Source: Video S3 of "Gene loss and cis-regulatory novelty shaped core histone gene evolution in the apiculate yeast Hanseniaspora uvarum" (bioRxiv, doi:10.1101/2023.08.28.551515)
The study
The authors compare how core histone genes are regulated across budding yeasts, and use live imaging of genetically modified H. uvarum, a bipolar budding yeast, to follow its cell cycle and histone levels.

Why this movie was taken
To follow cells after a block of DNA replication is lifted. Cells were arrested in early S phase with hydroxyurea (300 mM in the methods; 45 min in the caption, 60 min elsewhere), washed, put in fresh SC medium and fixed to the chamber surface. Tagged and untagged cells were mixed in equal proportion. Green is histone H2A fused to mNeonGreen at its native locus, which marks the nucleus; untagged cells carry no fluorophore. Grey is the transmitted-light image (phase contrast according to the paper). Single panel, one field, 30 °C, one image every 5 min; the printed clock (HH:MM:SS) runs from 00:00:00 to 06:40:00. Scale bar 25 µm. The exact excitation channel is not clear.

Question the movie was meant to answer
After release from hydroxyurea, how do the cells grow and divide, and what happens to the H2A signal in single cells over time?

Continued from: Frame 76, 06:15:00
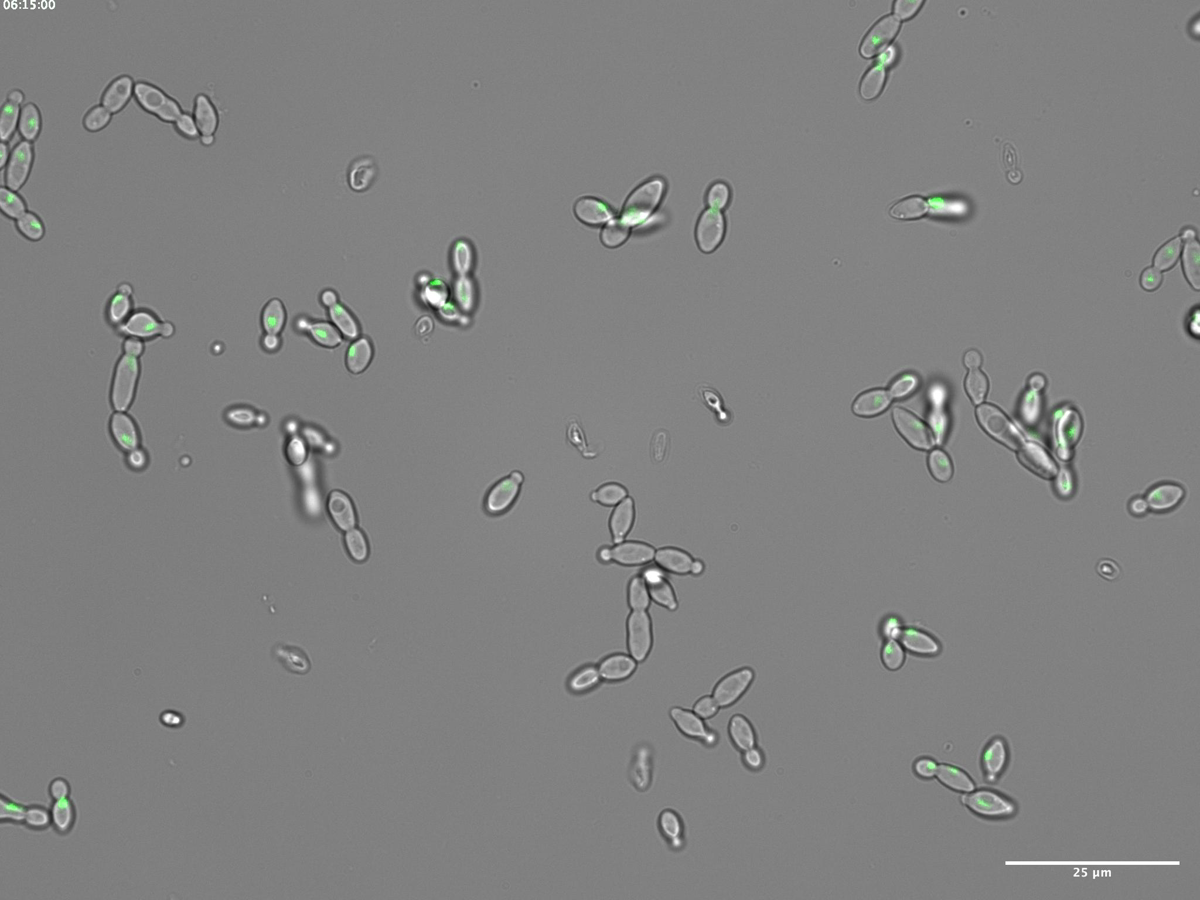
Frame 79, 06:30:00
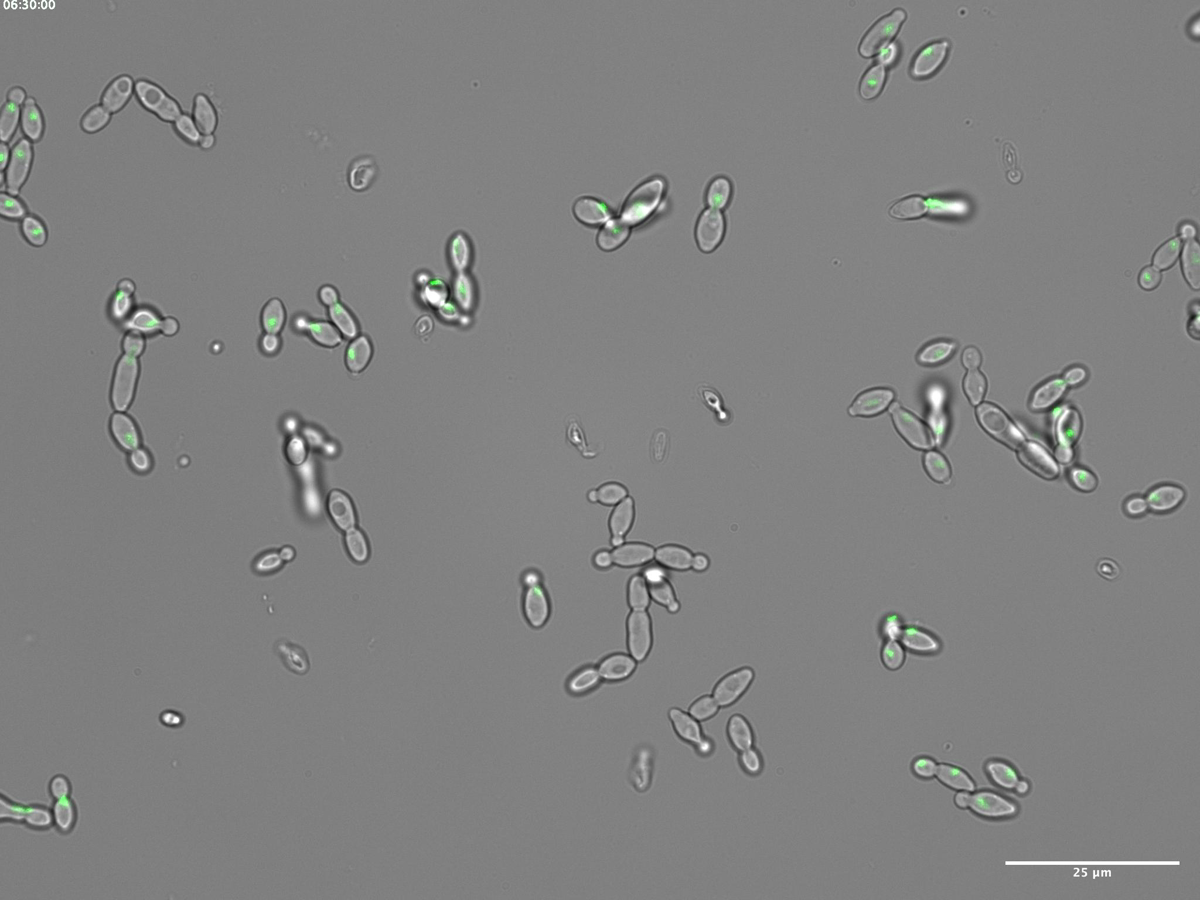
Release of daughters and rapid rebudding still dominate, and mothers rebud about as promptly as the cells they shed. Right of centre, a tagged daughter tips out of plane at 06:20, lies free by 06:25 and drifts off with one H2A mass, while its mother shows a small bud at the pole opposite the old junction. Near the top edge another tagged daughter is free by 06:20, and its mother carries a new polar knob at the end the daughter has just left, so a pole can be reused at once. Neither daughter has an obvious bud yet. The hinged tagged daughter on the right swings outward and has probably parted by 06:30.

Nuclear division continues in slower partners. The cell still attached to that top-edge mother splits its nucleus by 06:20, with one H2A mass in the cell and one in its small out-of-plane bud, about 35 minutes after its partner did. In the lower-right pair, the split H2A masses stay on either side of the neck, the one in the bud moving to its far end, which supports the earlier reading of anaphase. Beside it, the freed cell's bud enlarges. Another budded tagged cell brings its nucleus to the neck, and one above centre has chromatin on both sides, perhaps in early anaphase. H2A shows no general rise.

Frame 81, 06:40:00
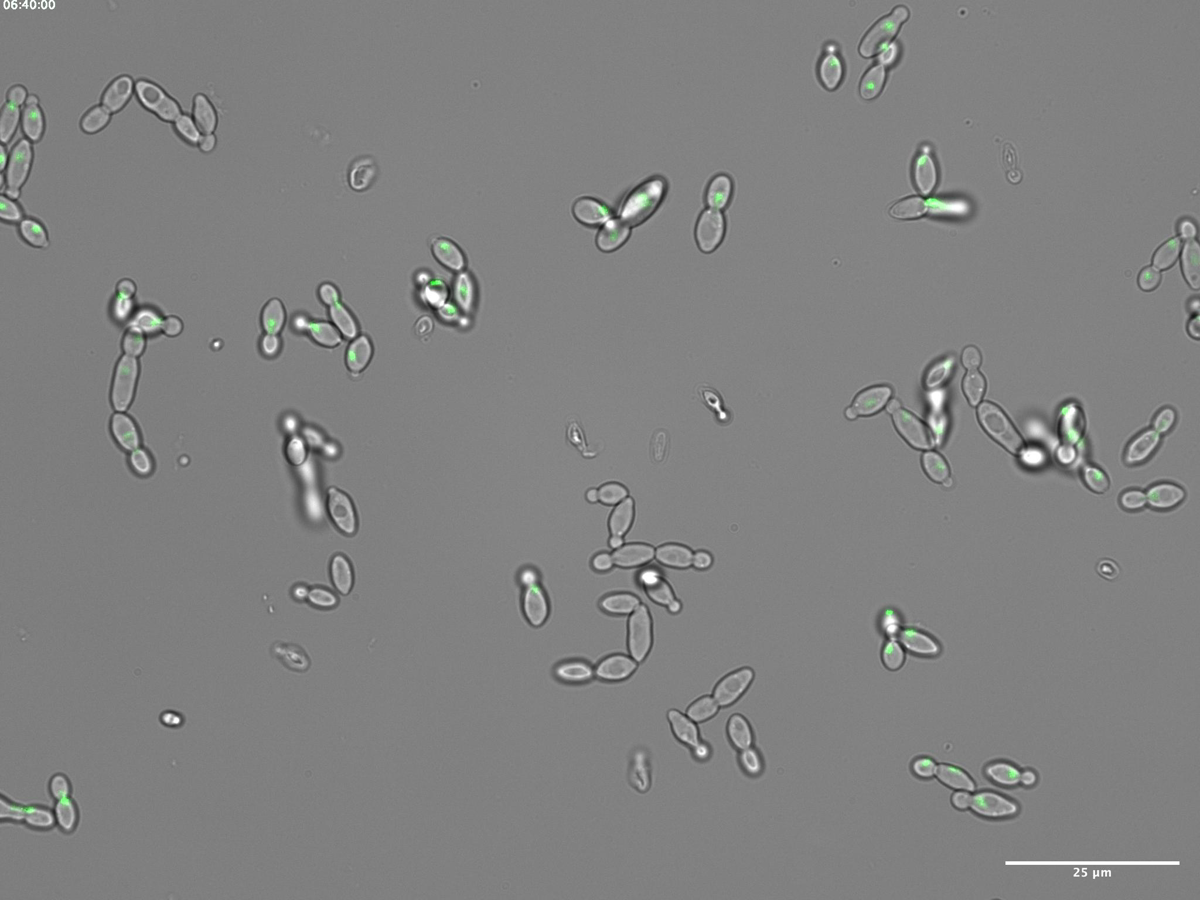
The recovered population ends the movie cycling asynchronously, with septum opening now the busiest step and rebudding close behind. An untagged daughter hinges on its mother at 06:35 and is free by 06:40; several other untagged partners pivot, including both end cells of one chain and another that tips out of plane. A tagged end cell also hinges by 06:35. The probably parted tagged daughter on the right is now clearly loose and already carries a bud, further evidence that the new cycle can begin around release. The daughter shed near the top edge probably budded within about 15 minutes, as two loose tagged cells there now have small polar buds, though drift blurs their identities. Mothers bud too, including one in that cluster.

Recovery is not complete everywhere. One tagged cell in the upper right has kept a single H2A mass throughout: it reached the neck by about two hours and now lies at the base of an out-of-focus bud, never visibly divided. The possible early anaphase above centre is not confirmed either.

The typical nucleus now carries about a third of the H2A signal it had at 00:00, although nuclei have become more than three times as numerous, so the total has risen only modestly. New H2A is made, but on this display it falls short of doubling in each cycle. The undivided cell has not dimmed, which argues against heavy bleaching, though its brightest parts are clipped.

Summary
H. uvarum cells grow a bud at a pole, bring the nucleus to the neck, divide it between mother and bud, then open the septum. At 00:00 most cells were budded with one undivided H2A mass, as expected for a replication block. Buds enlarged and nuclei gathered at necks, and many slid whole into the bud before dividing. The first splits came at about 01:40 and 02:00. Of 16 tagged nuclei followed, about half had divided by 03:15 and most by 03:45; stragglers divided near 04:15 and 05:00, and one never visibly did by 06:40. The first tagged pair separated by 02:55. From about 03:35, pairs hinged suddenly at old division sites, and new buds often appeared before separation. Second nuclear divisions began around 03:55 to 04:05 and were common by 05:50. By 06:40 the culture was cycling asynchronously. Untagged cells also budded, hinged and separated, so these behaviours do not need the tag.

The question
Largely answered for growth and division: cells keep growing, divide their nuclei after a long, variable delay, separate, and rebud quickly. Compare 00:00, 02:55, 04:45 and 06:40. H2A stays nuclear and does not surge. Its field total stayed within several percent up to 02:05, before most first divisions, although a doubling would have shown. Each split halves it; tracked sister nuclei then regained anywhere from almost nothing to about half before dividing again. The typical nucleus therefore fell to about 58% of its starting signal by 04:20 and a third by 06:40, while nuclei rose from 15 to about 55. In the unarrested cells of Video S2, total H2A rose about sixfold over the first four hours, keeping pace with nuclear number before dimming later. Arrested nuclei may have entered recovery already loaded with H2A and then diluted it, but slower synthesis, bleaching and focus also contribute possibly. About a quarter of the nuclear area is display-clipped at the start, so the true fall could be larger and some rises hidden. Replication is not shown, and nuclei of untagged cells are not visible.

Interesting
1. The first nuclear division took 100 minutes to five hours, yet an early cell divided again about 75 minutes after rebudding, near the roughly 80-minute cycle reported for unarrested cells. In five pairs the former bud made its second division at least 35 minutes before its mother; two other pairs were within 10 minutes. In the unarrested movie, mother and daughter rebud together. Extra bud growth during the arrest may give the former bud a size advantage. Sure of the order, not the cause. Measure volume at each division, with a replication marker.

2. Undivided nuclei can sit in the neck for an hour or more, or move wholly into the bud, so that anaphase returns one half to the mother. Unarrested nuclei divide soon after reaching the neck. Microtubule pulling probably continues while mitosis is delayed. Which checkpoint delays it is open, since fast-evolving Hanseniaspora have lost RAD9, MEC3, MRC1 and the spindle-checkpoint genes MAD1 and MAD2 (PMC6528967). Sure of the movement. Image tubulin and spindle poles with and without the drug, and depolymerise microtubules.

3. Cells often bud before or within minutes of release, and attached pairs hinge within about one frame (03:35–03:50, 04:40–04:50). Unarrested cells hinge too, so this is not caused by hydroxyurea. The new cycle may not wait for septum digestion. Hanseniaspora lack WHI5, a brake on G1 exit, and DSE2, a daughter-specific separation gene (PMC6528967), which might contribute to fast rebudding and lingering bridges. Sure of the timing, less of the mechanism. Image septum and G1/S markers faster, and vary osmolarity or chitinase activity.

